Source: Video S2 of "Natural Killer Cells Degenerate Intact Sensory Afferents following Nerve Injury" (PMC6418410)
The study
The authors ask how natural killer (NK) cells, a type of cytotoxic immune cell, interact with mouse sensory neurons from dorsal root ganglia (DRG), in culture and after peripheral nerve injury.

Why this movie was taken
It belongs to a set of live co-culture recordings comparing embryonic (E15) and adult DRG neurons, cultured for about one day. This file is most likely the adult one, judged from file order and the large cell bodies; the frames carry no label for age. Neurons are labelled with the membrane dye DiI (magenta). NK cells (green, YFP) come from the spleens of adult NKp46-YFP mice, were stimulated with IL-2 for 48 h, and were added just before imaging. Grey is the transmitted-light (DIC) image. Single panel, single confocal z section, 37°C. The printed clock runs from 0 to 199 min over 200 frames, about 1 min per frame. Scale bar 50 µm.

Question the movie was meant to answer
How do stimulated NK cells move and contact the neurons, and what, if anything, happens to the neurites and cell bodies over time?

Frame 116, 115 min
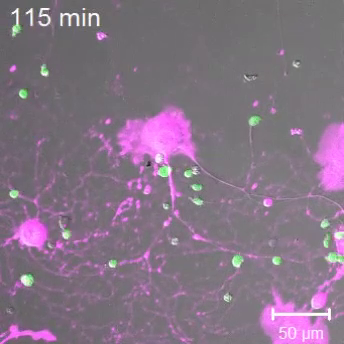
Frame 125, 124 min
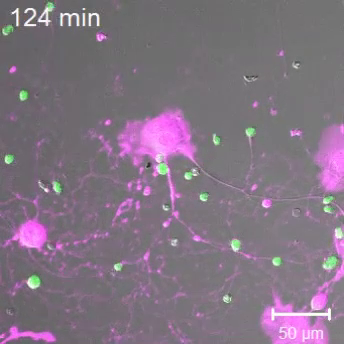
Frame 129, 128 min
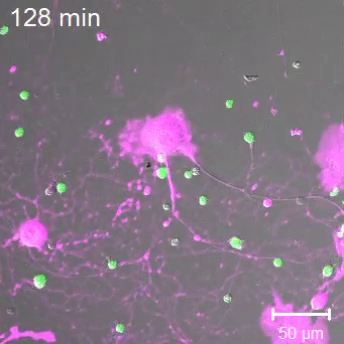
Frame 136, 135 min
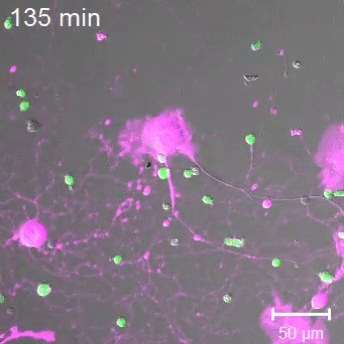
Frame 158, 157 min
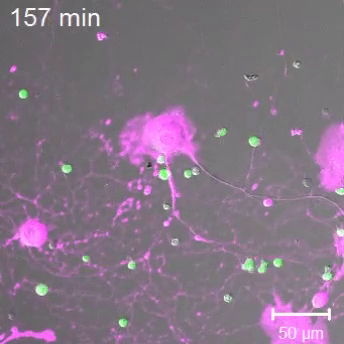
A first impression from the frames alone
A motile YFP-negative cell seems to be followed by two different NK cells in turn. Frames: a YFP-negative body leads an attached NK cell about 75 µm at 105-115 min, then leaves it at about 129 min. In the sampled frames at 135, 136, 142, 147 and 153 min, a second NK cell lies close to the same dark body while both travel away from the neurons and out toward the field edge. From 142 to 147 min the dark body appears to be ahead. The first follower stays behind near the neurites. The earlier notes did not describe the second companion. Inference: the dark cell may be a leukocyte without NKp46, or a weakly expressing NK cell, that attracts or tethers NK cells. Shared crowding or chance could also pair them.

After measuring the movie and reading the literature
Unlabelled cell seems to tow one NK cell
In one nerve-cell culture, a single unlabelled crawling cell moved about 0.12 mm with one natural killer cell stuck to its rear and then left it behind; a second killer cell later took nearly the same path without touching it, but most moving cells in that field headed the same way, so true following is not shown.

The tests that would settle cause - stains for cell identity, blocking adhesion, the same field without the dark cell - cannot be run here. What follows is 1 dark cell in 1 movie.

The dark cell came close to three NK cells: one was carried, one later took its path, one ignored it. Three other travelling dark cells each met one NK cell and none moved off with it. So neither towing nor following is general.

The carried case is solid as an observation. From frame 105 a flattened, shape-changing dark cell crosses the neurites with a rounded NK cell at the end of a drawn-out tail. Centres stay 7.6-11.2 µm apart over frames 106-121 while both move more than 110 µm. They stall together, part at frame 131, and the dark cell covers 75 µm in the next 10 min while the NK cell covers 8.5. No time-shifted track gives such a pair in 8 shifts. Towing by a rear tether is the likeliest cause, but it is inferred: the NK cell had already slowed during the stall, and its behaviour before contact is out of view. Nor is contact travel unique: two NK lobes appear to move together at frames 20-40, and mmc2 has one touching dark-green pair, often with the green cell ahead.

The second companion is weaker than described. It arrived alone, rested beside a still NK cell, and the dark cell passed at about 13 µm without visible attachment. It then ran 61 µm along the dark cell's path, 4 min behind, 5.4 µm off on average. Yet 19 of 28 other NK tracks have their longest run within 25° of its heading, and 2 of 20 fit the path equally well. Against this ordinary reading, a resting NK cell makes such an excursion within 12 min only 2.7% of the time (43 of 1617 stopped cell-minutes, 12 tracks), so timing plus route is unlikely for one named bystander. Because the event was chosen by eye, I keep attraction at about one in five, and the full serial case slightly lower. The source of the shared heading is unknown; mmc2 has less of it (run-level R 0.37 against 0.86).

An unlabelled cell is expected from 93% purity. The parts of the paper I read, Figures 1, S1 and S2 and the supplement do not show this. The nearest paper I opened reports activated NK cells dragging targets; left as new is one case with the NK cell as apparent cargo.

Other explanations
A) B follows D or its trail: for, 4 min lag at 5.4 µm offset, departure within minutes of D's passage, low restart rate; against, n=1, shared heading, C's immobility. About 20%.
b) D and A carried passively by a current: for, dark cells and most NK runs go upward; against, D changes shape, D and A stall together for 9-10 min, and D's heading with A (102°) is 33° off the field mean. About 10%.
c) A drives the pair or attacks D: for, activated NK cells can drag partners; against, D is ahead and keeps crawling after separation, no lysis seen. About 7%.
d) Contact guidance along a faint DiI strand near x=40-55: it matches only the lower part of the path. About 10% for leg 2, may combine with the bias.
e) Tracking artefact: the automatic tracker jumped to a static spot; corrected tracks agree with the frames. Unlikely.
f) D is an NK cell with silent YFP: not excluded; size and shape differ from its neighbours.

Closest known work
Nearest opened: PMC3945532 (passages). IL-2-activated human NK cells stay attached to target cells long after conjugation (110 versus 14 min for resting) and occasionally drag them along (data not shown). Same: a migrating leukocyte carries an attached partner. What is left as new: here the NK cell is apparently the cargo and an unlabelled cell the leader, 1 case, mouse cells on a DRG culture.
Abstracts only: PMC5225448, IL-2 NK clusters, no towing described; PMC5847168, NK cells attract cDC1, the opposite direction; PMC5954025, dendritic-cell Sema-3E regulates NK migration, described only at the level of the abstract.
Six searches found no paper on serial following of one unlabelled leukocyte by NK cells; this is a limited search.

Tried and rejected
Automatic track of D locked on a static spot near (50,246) and gave false distances; replaced (reused in 25 and 36). Frames without detection are interpolated.
DiI cargo as sign of a phagocyte: bright magenta points exceed the local reference in frames 105-107, 121 and 131, not in most others, none from 133; not used.
Calling the 47 runs of a check independent was wrong: they come from 26 tracks and include A and B. Redone with one run per track without them: R falls from 0.86 to 0.73. In mmc2 the run-level R is 0.37, same run-level method, so compare with 0.86, not 0.73.
Uniqueness of D-A among contact pairs: rejected, since merged NK-NK pairs are invisible to the search and one probable moving pair is seen.
Local control in the same corner: only 3 other NK runs, headings 47°, 12° and 83°; too few to use.

